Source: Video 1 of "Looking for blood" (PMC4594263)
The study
The article discusses intravital microscopy of Plasmodium sporozoites, the malaria parasite form delivered by mosquitoes, moving in the skin of living mice after inoculation, and asks how they leave the skin.

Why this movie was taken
It illustrates parasite movement in the dermis around blood vessels, and is credited to the Insight's first author. Blood vessels are white. Six parasites were tracked, each given its own colour (blue, yellow, red, green, cyan, magenta), and their paths are projected onto the vessel image from the same field; the colours identify individual parasites and are not a reporter signal. Dots appear to mark current positions and lines the path so far. Single panel, 190 µm by 190 µm (about 0.54 µm per pixel). Tracking covers 145 s; with 30 frames this is probably about 5 s per frame, though no clock is printed. Parasite species and strain, vessel label and inoculation method for this movie are not stated.

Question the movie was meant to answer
How do individual parasites move in the dermis, and does their speed or path shape vary with their position relative to blood vessels?

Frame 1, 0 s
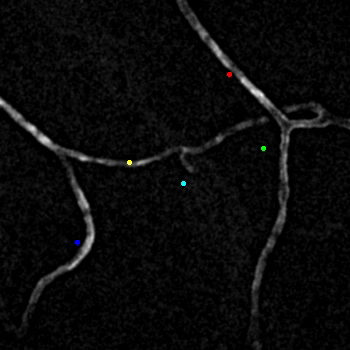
Malaria sporozoites deposited in the skin must cross the dermis and enter a blood vessel to reach the liver. Each is a slender, crescent-shaped cell that, from other work, glides at roughly 1–3 µm/s without crawling-type shape changes [PMC4594146]. An actin–myosin motor beneath its plasma membrane pulls surface adhesins such as TRAP rearward, driving the cell forward, and its curved, chiral body favours arcing paths where the surroundings permit. The experiment asks whether speed and path shape change near vessels, as they might if sporozoites recognise the endothelium or are physically guided by vessel walls and surrounding matrix.

The vessels here are only about 3–4 µm wide at half brightness, so probably capillaries, forming branches, a small loop and a short spur, with wide avascular dermis between them. Five parasites are marked, all within roughly 10 µm of a vessel in projection: one overlies the transverse capillary, one lies against the upper oblique vessel, one sits inside the bend of the lower branch, one lies just beyond the spur, and one beside the long descending vessel. The sixth is not yet marked. Without paths, none can be called moving or arrested, and the projection cannot show whether the overlying parasite is inside, touching, or above or below its capillary.

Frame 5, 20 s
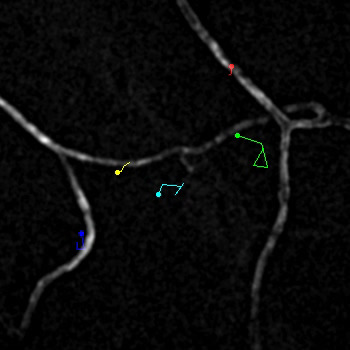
The parasites are actively gliding, at very different speeds. The one that began beside the long descending vessel is fastest, averaging about 2.3 µm/s. It almost closes a loop roughly 30 µm around, then leaves for the transverse capillary, ending near its edge. Sampled every 5 s, a curved sporozoite circling continuously would probably draw such a triangle, so the corners need not be abrupt turns.

The parasite near the spur covers about 1.4 µm/s but doubles back before moving away from the spur; a tight turn or a brief back-and-forth on a held adhesion could each explain that. The parasite in the vessel bend hooks to the wall and back, at about 0.8 µm/s. The one at the upper vessel creeps, at only about 0.25 µm/s, until it overlies that vessel.

The parasite first overlying the transverse capillary slides off and slows almost to a stop, so it was probably outside the flowing lumen, and vessel overlap alone does not predict slowness.

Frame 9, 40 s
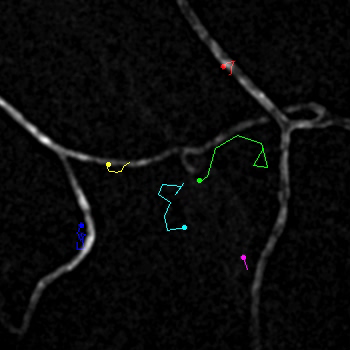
The sporozoites now switch between fast gliding and near-arrest. The fastest skirts the transverse capillary, veers off into dermis at about 3 µm/s, then brakes abruptly and is almost stationary by 40 s, a few micrometres beyond the spur tip. An adhesion that fails to release or a block in the matrix could each stall it, so this is not by itself evidence of vessel recognition. The parasite that began near the spur keeps about 1.7 µm/s, zigzagging into avascular dermis.

Those beside vessels remain slower and more confined. The one in the bend covers about 15 µm but gains only about 4 µm. The one that left the transverse capillary had not arrested, only paused; it curves back to the capillary edge. The one at the upper vessel crosses to the far side by 25–30 s, then turns and crosses back by 40 s. It passes over or under the vessel twice and is not swept along it, so it is probably outside the lumen.

The sixth appears beside the descending vessel at 35 s, probably entering the imaged depth, and glides at about 1.4 µm/s.

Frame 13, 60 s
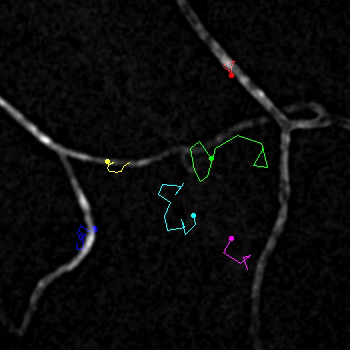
The sporozoites are searching locally, each gliding far further than it advances. The fastest one's stall was only a pause: it resumes by 45 s, runs up beside the spur, crosses the transverse capillary and arcs back, closing a loop about 50 µm around. It still averages nearly 2 µm/s, so crossing a vessel need not slow a parasite. Passing over or under the capillary is the simplest reading, though wrapping around it is possible.

The one in the vessel bend does the opposite. It moves onto the wall, crosses to its outer edge and slows to about 0.4 µm/s, which could reflect adhesion, confinement or hidden motion in depth. The parasites at the transverse capillary and upper vessel also stay at about 0.4 µm/s; the first shuttles within 3 µm, the second returns to its starting point.

Away from walls, the original spur parasite reverses sharply in open dermis, so turning needs no vessel. The late arrival turns briefly toward the descending vessel, then away, reaching about 2 µm/s. None visibly enters the blood.

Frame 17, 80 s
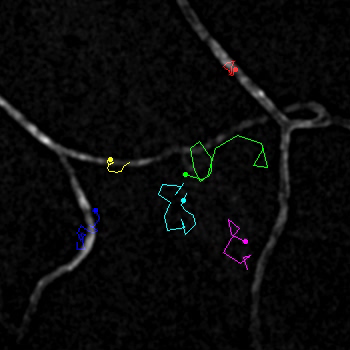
The sporozoites at the transverse and upper vessels have slowed almost to arrest, while those in open dermis keep gliding without advancing far. The two slow ones average only about 0.2 µm/s and remain over their vessels in projection. They fit prolonged contact with the wall, but tracks cannot separate adhesion from confinement or movement in depth.

The parasite at the vessel bend shows that such slowing is reversible: it shuffles on the wall until 70 s, then leaves its outer side at about 1 µm/s and curves back along the vessel.

The fastest parasite runs a second time down beside the spur, in the same direction as before. It slows near its earlier stalling place, then accelerates past the spur tip. A curved body that tends to circle, or a gap in the matrix, could each produce this repeat. The original spur parasite returns near its start before reversing, and the late arrival makes a tight loop at about 1.6 µm/s, then turns toward the descending vessel. None visibly enters the blood.

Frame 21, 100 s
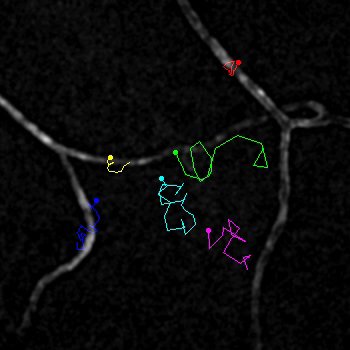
The sporozoite that was fastest earlier now brakes as it nears the transverse capillary. It passes beyond the spur at about 1.2 µm/s, slows to roughly 0.5 µm/s, and creeps almost straight to the projected edge. Wall contact or denser perivascular matrix could slow it, but it previously crossed this capillary quickly and stalled away from it, so one approach does not show recognition. Motion in depth would also shorten its projected steps.

The late arrival turns from the descending vessel and zigzags into avascular dermis at about 1.9 µm/s, gaining some 20 µm. The original spur parasite crosses its own path and revisits earlier ground at about 1.4 µm/s, so local searching continues.

The bend parasite returns onto its vessel, slows briefly, then leaves the outer side again, suggesting repeated, reversible contact. The transverse-capillary parasite is essentially arrested, whereas the upper one edges just off its vessel. None visibly enters the blood.

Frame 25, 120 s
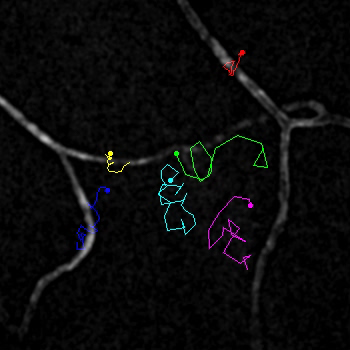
The fastest sporozoite has arrested at the edge of the transverse capillary, shifting by less than 1 µm over 20 s. This outlasts its earlier stall a few micrometres beyond the spur tip, so a lasting attachment to the wall or a physical trap there is more plausible. It could also precede entry, but no crossing is visible.

Arrest beside a vessel is not fixed, though. The other parasite on this capillary resumes moving: it shuttles 2–4 µm back and forth over the projected wall, perhaps because adhesions form and release without sustained traction.

Slowing also occurs away from walls. The upper parasite jumps at about 1.2 µm/s to roughly 7 µm off its vessel, then hovers. The bend parasite decelerates to about 0.4 µm/s as it moves farther into dermis. The late arrival sweeps a smooth arc at up to 2.3 µm/s, then brakes well short of the descending vessel. The original spur parasite loops again at about 1.1 µm/s, gaining only 5 µm.

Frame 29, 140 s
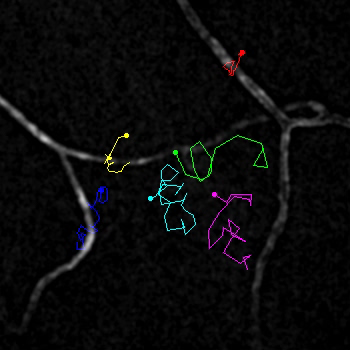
The sporozoite that shuttled over the transverse capillary breaks away. It makes one more back-and-forth, then shoots off the opposite side at about 2.2 µm/s and slows roughly 14 µm from the vessel. Its motor therefore stayed able to glide throughout the long confinement. Adhesions that finally released, or a gap found in the perivascular matrix, could each have freed it. The departure also argues that it had not entered the bloodstream.

The other parasite on this capillary remains arrested, now for about 40 s, so wall contact can end in either outcome. The upper one still hovers about 7 µm off its vessel, with no net gain.

In the dermis, the bend parasite closes a loop roughly 20 µm around, slowing midway and then regaining 1.1 µm/s, so its earlier deceleration was temporary. The late arrival turns from the descending vessel and partly retraces its own arc, reaching 2.2 µm/s, perhaps along an already opened path. The original spur parasite enters new ground while slowing to about 0.65 µm/s. None visibly enters the blood.

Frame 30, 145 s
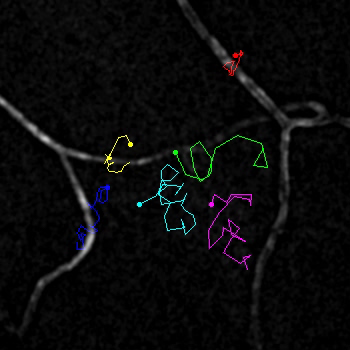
The sporozoite freed from the transverse capillary is already turning back: it hooks round at about 1.1 µm/s and closes to roughly 9 µm from the vessel. Its curved body could produce such a return without any vessel cue. The upper parasite also leaves its hover, gliding at about 0.7 µm/s to within some 4 µm of its vessel's projected edge. The other transverse-capillary parasite does not move, now for about 45 s, so it remains attached or trapped.

In open dermis, the original spur parasite continues nearly straight into new ground, recovering to about 1.4 µm/s. The bend parasite begins a second loop over its first, while the late arrival turns sharply and slows to about 1.1 µm/s.

Across the record, the longest slow, confined phases occur at vessels, but a fast crossing, and stalls or hovering several micrometres from a wall, prevent a simple rule. Six projected tracks cannot separate endothelial recognition from physical guidance, and none shows entry into blood.

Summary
Sporozoites are thought to glide by pulling adhesins rearward with an actin–myosin motor, so their speed depends on adhesion turnover and free space in the matrix. All five parasites marked at the start were moving by 20 s, and a sixth joined at 35 s. They alternated between gliding at about 1–3 µm/s and near-arrest, looping so often that net advance lagged far behind path length. The fastest stalled a few micrometres beyond the spur tip at 40 s, resumed, crossed the transverse capillary at 45–60 s, then arrested at that capillary's edge from about 100 s to the end. Another parasite stayed within about 5 µm of this capillary until 130 s, then left at up to 2.2 µm/s. The upper-vessel parasite remained confined within about 10–15 µm, crossing its vessel and back by 40 s and later hovering about 7 µm off it. The bend parasite left its vessel and was looping in dermis by 140 s, while the remaining two searched mainly in avascular dermis. None visibly entered the blood.

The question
Partly answered. Individual parasites moved by stop-and-go gliding along loops, reversals and zigzags. Speed varied with vessel position: steps within 3 µm of a vessel midline had a median of about 0.35 µm/s, against about 1.5 µm/s beyond 15 µm. The longest slow, tightly confined phases lay at vessels (transverse and upper vessels at 80 s, capillary-edge arrest at 120–145 s). This matches larger studies, which found slower, more confined motion near vessels [PMC4594146, PMC10205706]. The exceptions matter. Most distant steps came from only two parasites, and the bend parasite averaged about 0.7 µm/s both near its vessel and away from it. One parasite crossed the capillary at up to 2.4 µm/s (45–60 s), another hovered about 7 µm off its vessel (105–140 s), and tight loops also formed in dermis (80, 145 s). Six projected tracks without depth information cannot establish a general effect, or separate vessel recognition from adhesion or physical guidance.

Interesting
1. Sporozoites repeated parts of earlier paths: the fastest beside the spur (by 80 s), the late arrival along its arc (by 140 s), and the bend parasite around its loop (145 s). They may follow matrix gaps, or simply circle. The overlap is clear in projection, its cause uncertain. Three-dimensional tracking with collagen imaging would test this.

2. Several tight arcs turn the same way: the fastest parasite's capillary loop, the bend parasite's loop, the late arrival's sweep and the hook after capillary release. This could reflect the cell's chirality, but others turn oppositely, including the fastest parasite's first loop and the late arrival's tight loop, and the viewing side is unknown, so confidence is low. Measuring signed three-dimensional curvature across many parasites would test it.

3. The vessel label fades through the record without recovering, but unevenly: the upper vessel near the junction falls to about 40% of its early signal and the transverse capillary between spur and junction to about two thirds, while the small loop barely changes. The upper vessel also looks about 1 µm wider by the end. The fading is clear, its cause is not. Bleaching and a slow focus shift are the simplest explanations; a local change in perfusion is possible only if the label is in the plasma. Depth stacks with a known vessel label would distinguish these, and show how far each parasite really lies from a wall.

